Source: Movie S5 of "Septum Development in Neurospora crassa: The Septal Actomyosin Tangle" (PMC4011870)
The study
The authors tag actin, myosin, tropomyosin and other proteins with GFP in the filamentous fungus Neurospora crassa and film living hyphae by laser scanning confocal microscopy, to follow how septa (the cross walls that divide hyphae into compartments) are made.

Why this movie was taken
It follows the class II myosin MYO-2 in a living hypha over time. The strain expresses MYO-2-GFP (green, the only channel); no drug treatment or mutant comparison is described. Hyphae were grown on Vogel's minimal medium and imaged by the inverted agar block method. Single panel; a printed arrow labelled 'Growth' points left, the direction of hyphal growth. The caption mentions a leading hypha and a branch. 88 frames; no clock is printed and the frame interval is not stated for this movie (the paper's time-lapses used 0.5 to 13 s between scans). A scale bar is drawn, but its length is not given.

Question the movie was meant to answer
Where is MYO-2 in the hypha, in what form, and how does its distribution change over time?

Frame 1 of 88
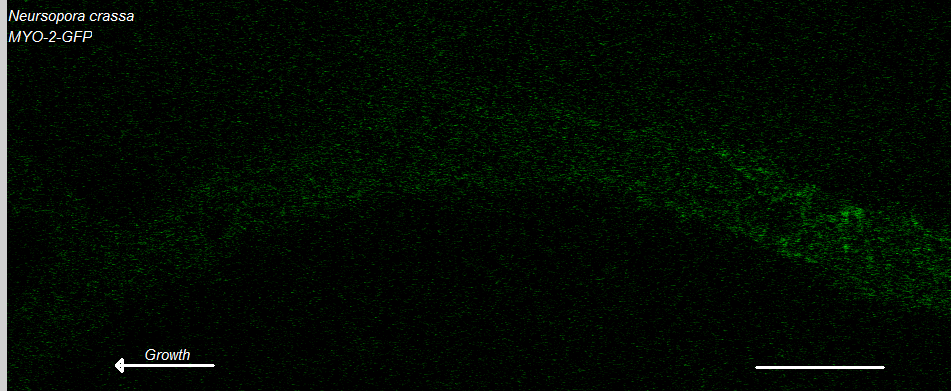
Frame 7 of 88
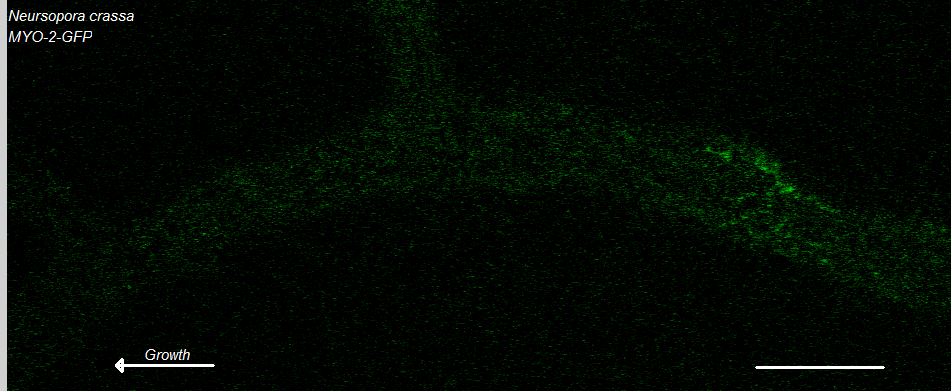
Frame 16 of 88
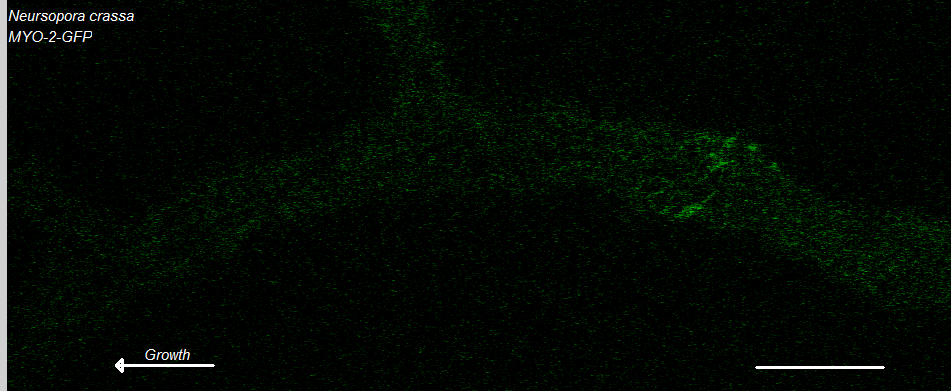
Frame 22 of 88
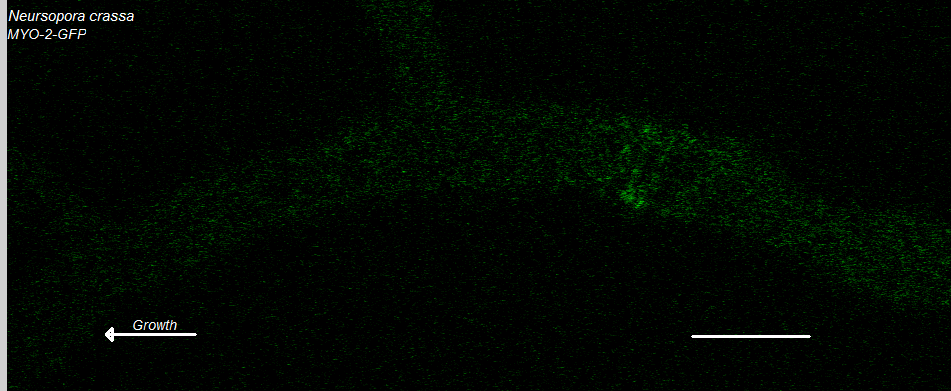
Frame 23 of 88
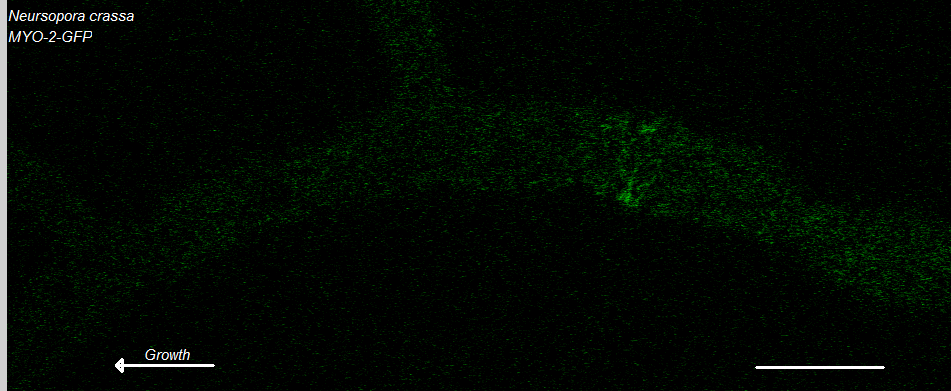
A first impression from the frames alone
A broad, mobile MYO-2 tangle comes before the septal ring and travels tipward before condensing. Seen: patches and strands spread over more than a hyphal width shift tipward by roughly two and a half hyphal widths while the branch stays put. They become a few transverse cables, then a pair, then one compact band by frame 42. Known: fission yeast condenses nodes assembled near the division plane, and Aspergillus myosin II strings coalesce at septal sites. Inference: here the septal machinery forms first as a travelling cortical network and settles on its site later, so a site-first placement model is not sufficient.

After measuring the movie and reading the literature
Myosin tangle travels tipward before forming a ring
In one living mould filament, a loose net of the motor protein myosin moves toward the growing tip for nearly three filament widths and then tightens into the ring that builds a cross wall, as the source paper already describes for actin and notes for myosin.

What cannot be decided comes first. This movie shows one myosin tangle in one hypha, in one optical plane, with no inhibitor and no second marker. It cannot say what moves the tangle or whether another protein marks the site beforehand.

What is seen is clear. A cross wall is built by a contractile ring, and here MYO-2 does not first appear at the ring's place. It enters as a loose band of strands about one hyphal width long, far behind the branch, and advances at 8.1 px/frame for about 245 px, nearly three widths, then narrows to cross-cables, a pair, and by frame 42 one band. The branch stays within 7 px. The final site carries no extra MYO-2 in early frames. Against the first reader's wording, the band is not clearly broader than one width, re-broadens in transit, and overshoots by about 15 px before settling back.

This is not a discovery. The source paper names the septal actomyosin tangle, describes its compaction, a migrating proto-ring and a tipward actin pulse, and notes a similar displacement for MYO-2, citing this movie. Fig. 4A shows an actin tangle moving to its site and coalescing. Fig. 5 is this hypha mirrored, beginning near frame 28, so the inbound journey is filmed but not plotted. Among four actin movies opened, two show a forward shift, weakly in one; S2 condenses roughly in place and S1 is too coarse. Aspergillus myosin strings that start to coalesce and then move elsewhere were reported earlier.

The interpretation goes further than the data. Late formin and BUD-4 fit a tangle that comes before known landmarks, but regular septum spacing implies a positional cue. That site-first placement is insufficient remains possible, not shown.

One feature was not found in print. Strands creep at about 2 px/frame inside a band moving at 8; correlation passed synthetic tests at 0, -2 and -8. In tracking, 27 of 27 strands were slower than half the band speed, 13 of 19 appeared ahead of its centre and 20 of 21 ended behind. The outgoing second wave shows the same gap. Against this, the tracker failed to find strands in a synthetic hauled band, 9 of 27 strands do not move tipward, and helical or out-of-plane strands could mislead. A relay of appearing and vanishing strands is therefore an even bet. Bleached marks on the moving tangle would decide: they fall behind in a relay and keep pace in a haul.

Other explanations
1. Stage drift or hyphal growth: excluded; branch fixed within 7 px while the band moves about 245 px. Under 1%.
2. Bulk cytoplasmic flow: not directly tested; cytoplasm texture was too noisy (peak r under 0.18), so that null does not count. Against it: strands move at about a quarter of the band speed. About 5%.
3. Ring arises separately at a pre-marked site while an unrelated tangle fades: the kymograph runs continuously into the ring and no early MYO-2 excess lies there. About 4% for a MYO-2 mark; a mark by another protein is not excluded.
4. One-sided compaction of a large stationary tangle: the band re-broadens in transit and its front advances. FOR it: strands move slowly, and faint MYO-2 ahead could lie below detection. About 7%.
5. Focus sweep along a tilted cortex: the diffuse outline is visible along the hypha throughout; no z-stack to exclude it fully. About 3%.

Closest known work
PMC4011870 (source, opened): nearest; same phenomenon. Left as new: only the comparison of strand speed with band speed, and the plotted inbound MYO-2 journey.
PMC3281053 (opened): A. nidulans MyoB strings coalesce into septal rings, sometimes start in one place, then move and form the ring elsewhere, and leave as strings. Same kind, different fungus; no band or strand speed in the passages read.
PMC3998894 (opened): N. crassa Lifeact SAT coalesces at the future site; misorganised in mst-1 deletion. No travel in the passages read.
PMC5757993 and PMC5783953 (not opened, abstract openings only): models of cortical flow with turnover; the second predicts travelling actomyosin-dense regions. Leads only.

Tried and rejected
Cytoplasm flow from diffuse texture: too noisy. Lower-edge drift check returned its boundary value, discarded. First drift script failed on a library argument. First strand tracker had thresholds too high (6 or fewer tracks, then crashed); relaxed version in a check. Its tipward speeds (median -0.9 to -2.2 px/frame) vary with threshold. Middle-row strand speed for frames 16-25 was unstable (CI -7.67 to 4.5). In late windows (frames 25-31) the apparent strand speed falls from -2 to -0.4 px/frame with lag, probably because the forming ring enters the window. Micrometre speed not claimed. Strand speed in S4 and S6 not attempted: frames look too far apart. Searches for later reports of mobile septal tangles found none.

